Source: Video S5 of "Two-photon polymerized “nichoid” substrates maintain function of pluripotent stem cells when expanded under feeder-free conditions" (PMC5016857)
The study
The authors culture mouse embryonic stem cells (R1 line) without a feeder layer on laser-written 3-D microstructured substrates, flat glass or decellularised kidney matrix, and compare pluripotency and differentiation. The cells form embryoid bodies (rounded multicellular aggregates).

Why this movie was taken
It belongs to the long-term control culture on flat 2-D glass without microstructures, used to characterise what these cells do on their own. LIF, a factor that supports pluripotency, was present up to day 3 and then withdrawn. This is day 20. The field contains embryoid bodies and surrounding cells, but nothing is labelled in the frames. Single panel, live transmitted-light view on an inverted microscope with a consumer digital camera; no fluorescent marker, so colours report nothing specific. No clock or scale bar; frame interval not stated. Many of the file's frames are repeats.

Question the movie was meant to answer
What do the embryoid bodies and the cells around them do over the recording; does anything move or change, where, and with what timing?

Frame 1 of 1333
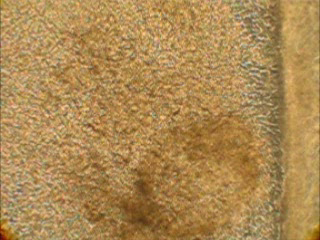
These mouse embryonic stem cells have grown into a dense, heterogeneous culture on flat glass, seventeen days after LIF withdrawal. LIF normally acts through STAT3 to support self-renewal. Without it, and with cells packed into embryoid bodies, local signalling among neighbours pushes R1 cells toward derivatives of all three germ layers, so by day 20 most have probably left pluripotency, though no marker here can confirm that or identify a lineage.

The cells form a nearly continuous, granular sheet in which single outlines are hard to resolve, as expected where they overlap. Broad, dense patches with blurred margins, including an arc-shaped one near the straight border, absorb and scatter more light; these are probably thick embryoid bodies that have attached and spread into the surrounding layer. Along that border, probably the edge of the glass, the texture becomes coarser and more fibrous, suggesting elongated cells, while the zone beyond lies out of focus.

The recording asks what this tissue does unprompted. In other cultures of this age, cardiomyocytes can beat rhythmically and pull on passive neighbours, while crawling or spreading is much slower. One still frame shows architecture only, so whether any region contracts must come from later frames.

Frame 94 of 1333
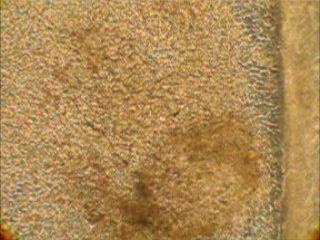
The tissue is beating: the sheet between the dense bodies contracts and relaxes. The opening frame catches a contraction, which is released by about frame 10. After a long rest the tissue shortens again near frame 61, to about two-thirds of the opening extent, and is back at rest within about two views.

The displacement is directed, not a flicker. The neck of the darker body, the near part of the arc-shaped body and the faint dense patch on the opposite side all move into the sheet lying between them, then return to the same places. Border cells are drawn slightly the same way, while the zone beyond the border stays still, so neither a refocus nor a shift of the dish explains it. Inward pulling from several sides means the sheet itself probably shortens and drags the thicker bodies along. Cardiomyocytes are the likely source, since coupled cells firing a calcium transient would pull together like this, but nothing here marks cell type or calcium. No cell crawls, spreads or detaches, and the current frame shows the resting layout.

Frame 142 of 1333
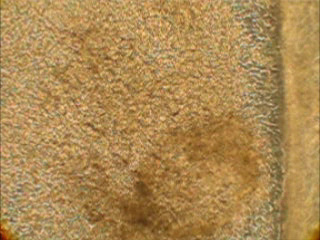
The tissue beats twice in this interval. It contracts just after the start, near frame 97, rests with all cells in their original places, then contracts again near frame 139. The current frame catches that second beat already about two-thirds relaxed, which is why the fine texture looks only partly rearranged and the dark clefts softened.

The beats come 36 and then 42 frames after the one before, and both draw the same cells along the same paths: the darker body's neck travels furthest, by about 1% of the field width, and the sheet ahead of it narrows. A steady, synchronous pull like this is what coupled cardiomyocytes would give, each calcium transient starting actomyosin shortening and gap junctions passing excitation between neighbours, though cell type and calcium are not reported. Crawling cells would drift and stay displaced. Border cells follow only weakly, and the zone beyond them is still.

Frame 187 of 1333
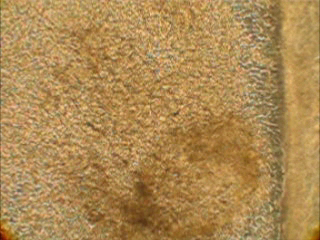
The tissue finishes relaxing from its last beat and then rests. Within about two views of the previous frame the dark clefts regain their sharp contrast and the dense bodies are back in place, and this layout holds almost to the end. At the current frame the cells have moved very slightly inward, by less than a tenth of a full beat but in the usual converging pattern, so this is probably the first moment of another contraction.

Contraction occupies only a few views and the rest lasts much longer. That is how a spontaneously firing heart-like tissue would behave if calcium is cleared quickly and a slow pacemaker depolarisation then leads up to the next beat, but this movie reports neither calcium nor voltage. Return to the same arrangement shows that the sheet, its junctions and its matrix recoil elastically and no lasting rearrangement builds up.

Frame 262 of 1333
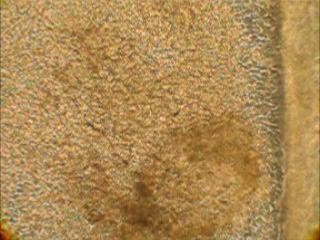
The tissue beats twice, near frames 190 and 226. In each beat the darker body's neck, the arc-shaped body and the faint dense patch are pulled into the sheet between them, the dark clefts thin, and all return to their resting places within about three views. The tissue is at rest in the current frame.

The first beat comes 51 frames after the one before it and the second only 36, so the rhythm is recurrent but uneven. Both beats are nearly full strength and follow the same paths, which suggests that the same cells are recruited each time and that only the timing of the trigger varies. Coupled cardiomyocytes with an immature pacemaker would fit, although no marker identifies them. Sheet cells between the pulled bodies are squeezed closer together, while cells toward the border are stretched slightly and barely move, as expected of passive neighbours attached to a contracting patch.

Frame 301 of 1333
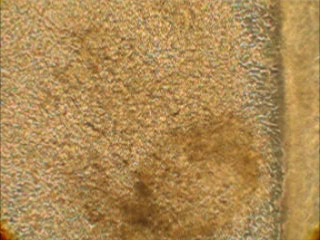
The tissue beats twice in this interval, near frames 265 and 298, both at full strength. Each time the darker body's neck and the arc-shaped body move into the sheet, the faint dense patch moves to meet them, and the dark clefts lose their sharp ends. The cells are fully back at rest between the beats. The current frame shows the second beat with only about a seventh of its displacement left.

These beats follow at 39 and 33 frames, close to the shorter spacing seen earlier, so the tissue is now firing fairly regularly. Rise takes one or two views and the return somewhat longer, as when actomyosin shortens quickly and calcium clearance and elastic recoil set the slower return. Coupled cardiomyocytes remain the probable source, with identity unproven. Border cells are drawn the same way but only weakly, because the pull falls off across the sheet or adhesion anchors them.

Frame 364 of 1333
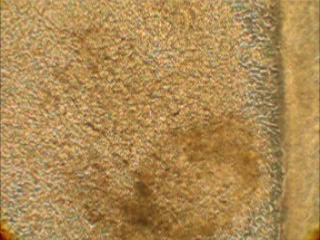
The tissue pauses longer than usual and then beats once. It finishes relaxing from the previous beat in the first views, rests with cells in their usual places, and contracts near frame 358, about 60 frames after the last beat instead of the 33 to 42 that is more common. The current frame shows this beat almost over, with about a seventh of the displacement left, so the fine texture below the faint dense patch is only slightly altered.

The beat after the pause is no stronger than those before it and follows the same paths. The trigger therefore probably came late or failed to spread once, while the contractile cells themselves stayed sound. The large cleft seems to move little because it lies within a part of the sheet that is squeezed from several sides, where the pulls partly balance. Cardiomyocytes remain the likely source without proof, and the culture is neither migrating nor retracting.

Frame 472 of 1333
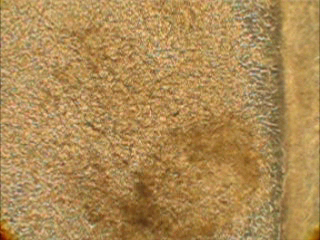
The tissue relaxes from its last beat and then stays silent for the rest of the interval, the longest pause so far. By a view or two after the previous frame the fine texture and dark gaps are back in their resting positions, and no contraction, full or partial, follows up to the current frame, more than 110 frames after the last beat.

No small local twitch appears in the sheet during this silence, so the whole coupled patch is resting together. Either the pacemaking cells stopped firing for a while or their impulses failed to reach the contractile sheet, and without a voltage or calcium signal these cannot be told apart. The resting layout is unchanged, so the pause is not caused by detachment or damage, and repeated beating has left no measurable creep: junctions and matrix hold the sheet as an elastic whole.

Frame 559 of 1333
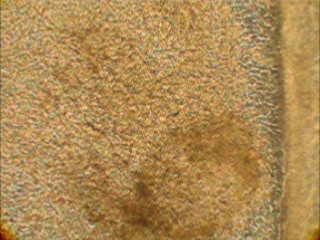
The tissue ends its long pause at the very start of this interval and beats twice. It contracts near frame 475, about 117 frames after the previous beat, and again near frame 520, 45 frames later. The darker body's neck, the arc-shaped body and the faint dense patch converge on the sheet as before, then return, and the current frame is at rest.

The first beat after the silence has the same paths and nearly the same size as those before it, so the contractile cells had not weakened. A gap about three times the common spacing would fit two missed beats, for instance if a pacemaker kept time but its impulse failed to spread, although a pacemaker that simply stopped and restarted could give the same interval by chance. Cells with weak gap-junction coupling could allow such failure. This is a guess, since only movement is recorded. The dense bodies and border cells end the interval where they started.

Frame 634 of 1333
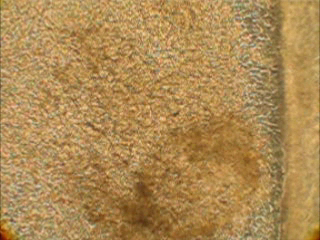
The tissue beats twice, near frames 562 and 601, each time resuming its resting layout within a few views. The beats come 42 and 39 frames after the one before, so after the long pause the tissue has settled into a fairly even rhythm. The current frame is at rest.

The near part of the arc-shaped body and the neck of the darker body move into the sheet in both beats, and the sheet between them is compressed while the border margin is slightly stretched. This favours contractile cells in the sheet beside the thick bodies, which pull the bodies inward as load, though cells within their near margins could shorten too. Synchronous movement on all sides implies good coupling, as gap junctions between cardiomyocytes would give. Cell identity remains unproven.

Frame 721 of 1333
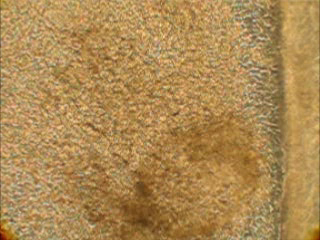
The tissue beats three times in this interval, near frames 639, 676 and 718, at spacings of about 36 to 42 frames. In each beat the darker body's neck and the arc-shaped body are pulled into the sheet, the faint dense patch moves in from the opposite side, and everything is back at rest before the next beat. The current frame catches the third beat about four-fifths relaxed, so its texture looks only partly rearranged.

That partial layout is a late phase of a full contraction, since the tissue reached nearly full displacement one view earlier and the remaining displacement points the same way everywhere. The whole patch thus relaxes together, without one part lingering. This is the steadiest run so far, as expected when one pacemaking site drives a well-coupled sheet of cardiomyocyte-like cells, although neither the site nor the cell type can be seen here.

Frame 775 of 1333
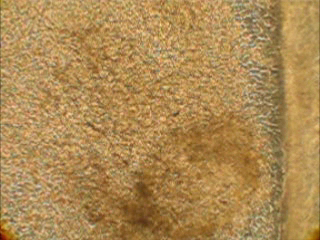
The tissue finishes relaxing from its last beat and then pauses. The darker body's neck and the cells around the large cleft reach their resting places within about two views of the previous frame, and no contraction follows up to the current frame, some 57 frames after the last beat, longer than the 36 to 42 of the steady run just before.

The fast part of relaxation is over in one or two views and only a small remainder fades afterwards. Calcium clearance and release of actomyosin tension would give the fast part, and elastic recoil of junctions and matrix the slower settling, but the movie reports only movement. The pause shows that the rhythm is unsteady even when the contractions are uniform, which points to the trigger or its spread and not to the contractile cells. The dense bodies and border cells hold their places.

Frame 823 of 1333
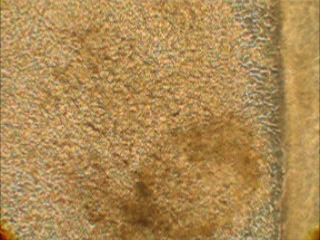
The tissue beats twice, near frames 778 and 817. The first beat opens the interval, 60 frames after the previous one, and the second follows at the more usual 39. Both are full strength: the dense bodies and the faint patch are drawn into the sheet between them and then released. The current frame shows the end of the second beat, with less than a tenth of its displacement left, so the slightly altered texture near the large cleft is the last of relaxation.

A late beat followed by one at normal spacing suggests that the rhythm recovers at once after a delay. In coupled cardiomyocytes this could happen if an impulse fails to spread, or if the pacemaker fires late once. The two beats move every region in the same direction and proportion, so the same network is recruited each time. Cell identity remains unproven.

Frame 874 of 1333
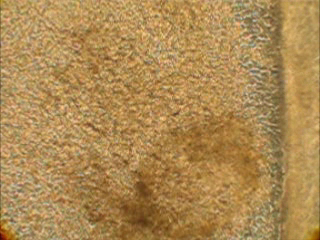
The tissue completes its last relaxation, rests, and beats once more near frame 871, 54 frames after the previous beat. The current frame catches it about three-quarters relaxed: the texture below the faint dense patch is still shifted and the cleft is softened, while most of the return has already happened.

The remaining displacement has the same form as in a full beat, with the darker body's neck, the arc-shaped body and the faint patch all still slightly drawn toward the sheet. The change looks strongest near the faint patch only because texture there is easily altered by a small shift, so it gives no evidence for a separate contractile focus. The evidence favours one coupled patch that shortens and relaxes together. The 54-frame spacing repeats the pattern of occasional late beats. Cardiomyocyte-like cells remain the probable source.

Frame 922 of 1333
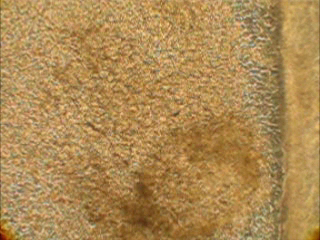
The tissue finishes relaxing and then rests without a beat. The bright cell cluster below the faint dense patch, the pale curved strip beside it and the large cleft regain their crisp outlines within about two views of the previous frame, and they keep their places to the current frame, about 51 frames after the last beat.

This again exceeds the usual spacing of about 39 frames, so the tissue is in one of its longer pauses. All regions rest together, and no part of the sheet twitches alone, as expected if excitation must spread through the coupled patch before any visible shortening occurs. Cells return to the same neighbours, which shows that junctions and matrix store the strain and release it once actomyosin lets go. Whether the pacemaker fell silent or its signal failed cannot be told from movement alone.

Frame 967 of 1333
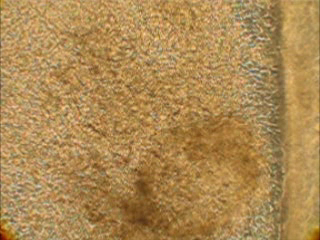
The tissue beats twice at full strength. The first beat, near frame 928, ends a pause of 57 frames, and the second follows 39 frames later; the current frame shows it close to peak contraction.

Here the geometry of the beat is clear. The neck of the darker body is pulled furthest into the sheet, the arc-shaped body moves the same way and away from the border, and the faint dense patch comes in from the opposite side. The sheet between them loses roughly 5% of its local area, so the shortening lies mainly there, beside the thick bodies, and the bodies are probably dragged as load. The large cleft and the small gap beside the arc-shaped body lie within the squeezed sheet, and the gap closes and pales as its sides meet. Border cells are pulled weakly toward the sheet and the margin stretches. Coupled cardiomyocytes reaching the same shortened state at each calcium transient would explain this, though their identity is unproven.

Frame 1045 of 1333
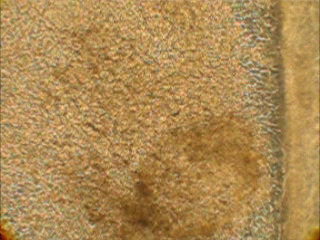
The tissue relaxes from the contraction at the previous frame and beats twice more, near frames 1003 and 1042, at 36 and 39 frames. The first is a full beat. The second reaches only about 60% of full displacement in the views available, and the current frame shows it mostly relaxed, with about a seventh of a full beat left.

The smaller beat has the same pattern everywhere, with the darker body's neck, the arc-shaped body and the faint patch all moving less but in proportion. It is therefore not one part of the network firing alone. A smaller calcium release in all the coupled cells would fit, but the true peak may simply fall between captured images, so a real loss of strength is uncertain. With the beat before them, these form another run of near-even spacing. Border cells follow weakly, as in every beat, and cardiomyocyte-like cells remain the probable source.

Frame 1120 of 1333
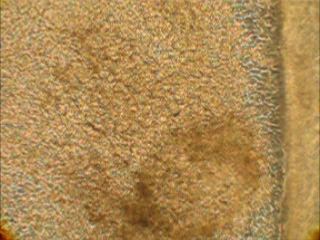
The tissue relaxes fully and then stays at rest to the end of the interval, its longest pause since the one that ran from about frame 358 to 475. The small cells beside the faint dense patch and the large cleft are back in their resting places within about two views, and by the current frame 78 frames have passed without a beat, twice the usual spacing.

No part of the sheet contracts alone during this time, so the whole coupled patch is silent. A gap of this length would fit one missed beat, from a pacemaker that skipped or an impulse that failed to spread, but movement alone cannot separate these. Late in the interval the zone beyond the border shifts very slightly along with the cells, so that is movement of the dish or camera and not a beat; it accounts for the small change in texture near the end.

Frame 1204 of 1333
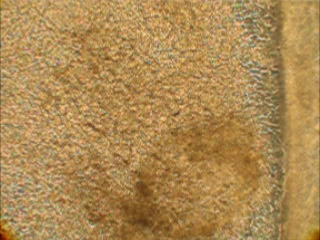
The tissue resumes beating and contracts three times, near frames 1123, 1162 and 1201. The first beat comes about 81 frames after the previous one, twice the common spacing, and the next two at 39 frames each. All are near full strength, and the dense bodies and faint patch return to rest between them. The current frame catches the third beat about four-fifths relaxed, which explains its partly rearranged texture.

After the pause, then, the tissue falls straight back into its usual rhythm and strength. A gap close to twice the cycle favours a single dropped beat over gradual slowing, though several dropped beats would need to be timed before a pacemaker that keeps time through the silence could be inferred. The full and partial layouts are phases of one contraction, so they need no partial recruitment of the network. Coupled cardiomyocyte-like cells remain the probable source.

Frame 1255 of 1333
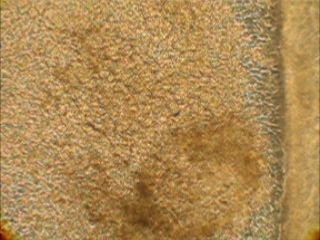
The tissue finishes relaxing from its last beat and rests for the remainder of the interval. The small rounded cells below the faint dense patch and the large cleft regain their outlines within about three views of the previous frame. The dense bodies, the gap beside the arc-shaped body and the border cells then hold their places, with no contraction up to the current frame, about 54 frames after the last beat.

This is another pause longer than the usual 39 frames, after two beats at normal spacing. The uniform contractions and uneven intervals again place the irregularity in the trigger or its spread, not in the strength of the contractile cells. Each beat leaves the cells beside the same neighbours, so junctions and matrix recover the strain fully and no remodelling accumulates on this time scale.

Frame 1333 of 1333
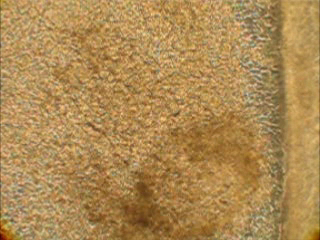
The tissue beats twice at full strength, near frames 1258 and 1297, and then rests to the end of the recording. The first beat comes 57 frames after the one before and the second 39 frames later. In both, the darker body's neck, the arc-shaped body and the faint dense patch are pulled into the sheet between them, the gap beside the arc-shaped body thins, and the same cells return to the same places within a few views.

Over the whole movie the tissue contracts repeatedly, along the same paths and with similar strength, while the spacing alternates between a common cycle of about 39 frames and longer pauses. This best fits a patch of coupled cardiomyocyte-like cells in the sheet beside the embryoid bodies, firing spontaneously and straining their passive neighbours, which recoil. No migration or lasting retraction is visible. Without a marker or a calcium signal, cell identity and the cause of the pauses stay unproven.

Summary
Twenty days into culture and seventeen after LIF withdrawal, the mouse ES cells form a dense sheet with thick patches, probably embryoid bodies that have attached and spread. The tissue beats. It opens in a contraction and then contracts 27 more times, near frames 61, 97, 139, 190, 226, 265, 298, 358, 475, 520, 562, 601, 639, 676, 718, 778, 817, 871, 928, 967, 1003, 1042, 1123, 1162, 1201, 1258 and 1297. In every beat the neck of the darker body, the arc-shaped body and the faint dense patch move into the sheet lying between them and then return to the same places. No cell visibly migrates, and no lasting retraction builds up.

The probable mechanism is coupled cardiomyocyte-like cells: a calcium transient triggers actomyosin shortening, gap junctions spread excitation, and passive neighbours recoil when calcium falls. Neither the cell type nor these molecular steps are shown here.

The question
The movie answers well for movement. The sheet beside the embryoid bodies contracts, losing roughly 5% of its local area, and the thick bodies are pulled inward with it; the darker body's neck moves furthest, by about 1% of the field width. Border cells follow weakly and their margin is slightly stretched. The zone beyond them stays still during beats, so refocus or a moving dish is not the cause, and the compression refreshes recur on a different schedule. Contraction rises in one or two views and is almost over within about three more. Beats usually come 33 to 45 frames apart (18 of 26 measured intervals, median 39), but eight are longer: five of 51 to 60 frames, one more of 57 to 60, one of 81 and one of 117. The frame interval is not stated, so the rate cannot be given. If the file plays at about 30 frames per second, 39 frames would mean roughly 46 beats per minute, close to the 43 reported for purified mouse ES-derived cardiomyocytes (PMC4575154). Frames 1 and 967 show contraction, 142, 721, 874 and 1204 relaxation, and 1333 rest.

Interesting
1. Contractions are uniform while their timing is not. All beats share one displacement pattern, yet the spacing shifts between about 39 frames and longer gaps, two of them near twice (81) and three times (117) the common cycle. Impulses from a steady pacemaker may sometimes fail to spread, or the pacemaker may pause. Confidence in the irregularity is high, in its cause low. Another day-20 recording from this culture series beats about every 34 frames with no long pause, so the irregularity is not general. Voltage or calcium imaging of pacemaker and sheet together would separate the two; ivabradine, which slows mouse ES-derived cardiomyocytes (PMC4575154), would test the pacemaker current, and a gap-junction blocker the spread.

2. The convergence lies in the sheet between the aggregates, not at the centre of any thick body. Contractile cells may sit mainly beside the embryoid bodies, with the bodies as passive load, although cells in their near margins could contribute. Confidence is moderate, because movement shows where tissue is squeezed, not which cells pull. Staining for cardiac troponin T and alpha-actinin, or laser cuts between sheet and body, would test it.

3. The beats near 61 and 1042 reach only about 60% of full displacement, in the same pattern everywhere. All coupled cells may have contracted less, or the peak may have fallen between captured images. Confidence is low. Faster video with timestamps would decide.

